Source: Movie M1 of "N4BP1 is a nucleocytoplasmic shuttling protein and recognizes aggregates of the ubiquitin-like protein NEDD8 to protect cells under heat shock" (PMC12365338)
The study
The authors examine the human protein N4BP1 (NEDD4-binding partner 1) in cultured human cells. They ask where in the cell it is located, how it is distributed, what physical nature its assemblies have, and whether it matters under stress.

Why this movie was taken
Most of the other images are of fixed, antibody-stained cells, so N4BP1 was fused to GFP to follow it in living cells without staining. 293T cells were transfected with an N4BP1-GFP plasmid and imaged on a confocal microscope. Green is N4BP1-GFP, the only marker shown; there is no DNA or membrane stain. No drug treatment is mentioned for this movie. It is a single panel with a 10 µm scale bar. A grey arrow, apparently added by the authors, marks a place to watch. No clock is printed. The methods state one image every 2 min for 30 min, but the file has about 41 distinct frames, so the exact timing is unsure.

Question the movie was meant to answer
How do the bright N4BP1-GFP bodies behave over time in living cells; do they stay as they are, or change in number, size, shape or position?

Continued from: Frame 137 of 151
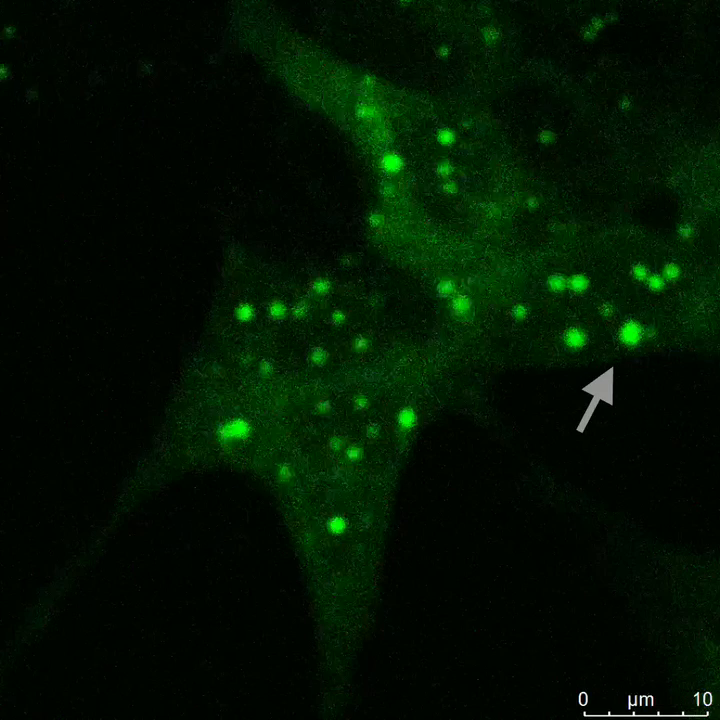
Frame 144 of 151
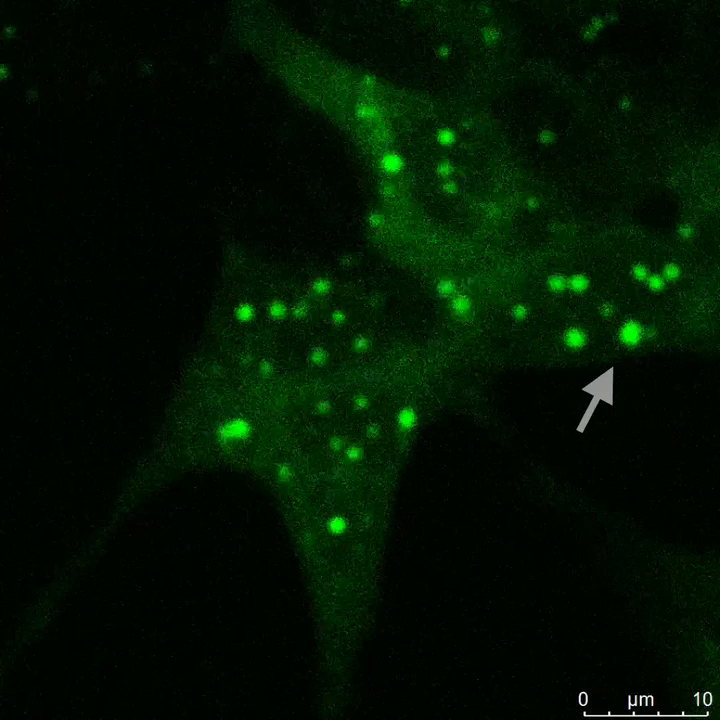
The N4BP1 bodies show no change over this interval: every body, contact and patch of diffuse protein matches the previous view. Because these bodies jostled in every earlier interval, and even the grain of the signal looks the same, this is one recorded time point held on screen, not a cell at rest. The unchanged joined body at the arrow therefore adds no further evidence of persistence, and the case for its fusion still rests on its lost waist and on its staying single and large when the focus shifted.

Taken together, the movie shows discrete, mostly round bodies that persist, move within living cells and often touch reversibly, with one probable merger between large bodies. That pattern fits viscous condensates that coalesce only occasionally, perhaps because a resistant surface or stiff interior slows them. It does not measure how fast N4BP1 exchanges with the dilute pool; photobleaching recovery would test that.

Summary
N4BP1-GFP in these 293T cells divides between a dilute pool and dense, mostly round bodies, already assembled at frame 1. The bodies persist while the cell carries and jostles them. Most contacts reverse: a smooth rod in the arrowed cell at frame 107 was two bodies again by 118, and an apparent fusion at 128 had separated by 137. The main exception is at the arrow. Two large bodies approached and withdrew through frames 38-88, joined outlines at 98, formed a lumpy mass by 118, lost their waist by 128 and were still a single body at 137. The arrowed cell's prominent bodies fell from eleven to ten, matching that one loss. This fits viscous condensates that coalesce occasionally, perhaps because stable contact is the slow step. The file holds 15 distinct images, each repeated for several frames, with the last held from 137 to the end. At the stated 2 min per image they span about 28 min, agreeing with the stated 30 min, so each image change is probably about 2 min.

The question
The bodies do not stay fixed, but most keep their identity. Their positions change throughout, and contacts form and break (frames 28-38 and 107-118). Number and size change little, except where two large bodies at the arrow probably become one larger body (frames 98-137). Shape changes too: one elongated body at that cell's far end turned and became round between frames 47 and 68 at nearly constant size. Small specks in the cell with long processes may also have merged (47-68), less certainly. I saw no convincing new assembly, splitting or dissolution, because bodies that appeared or faded usually did so with focus changes. The movie answers the question partly: mobility and persistence are clear, fusion is likely in one case but not proved, and liquid exchange is untested. The joined body lies across the earlier line of contact and is seen in only two images, so overlap in depth remains possible.

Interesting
The two-lobed body never rounds in 15 images, about 28 min, although the arrowed pair apparently merges within one image interval after touching for three images. Bodies may differ in fluidity or age, or the two-lobed pair may only adhere. The persistence is clear; its cause is uncertain. Photobleaching recovery on individual bodies, with z-stacks, would test it.

That body also travels about 8 µm toward the cell centre relative to bodies near the top, but only about 4 µm relative to a bright body at the cell's opposite edge. At roughly 0.3 µm/min it creeps far more slowly than a sustained motor run, so the cell's own shape change and retraction of the process probably carry it, although brief transport between images is possible. I am fairly sure of the movement, not the mechanism. Labelled microtubules, nocodazole and dynein inhibition would separate these.

What the bodies are is open. Other work found N4BP1-GFP granules in HEK293T cells to be cytoplasmic P-bodies, and cites earlier reports of N4BP1 in nucleoli and PML bodies (PMC13586276). Here many bodies lie over regions with less diffuse N4BP1, notably in the upper cell at frame 118, which could be nuclei, while others sit in processes and must be cytoplasmic. Bodies above or below a nucleus could look nuclear in projection, so this is a guess. Live DNA, nuclear-envelope and EDC4 markers, with endogenously tagged N4BP1, would test it.

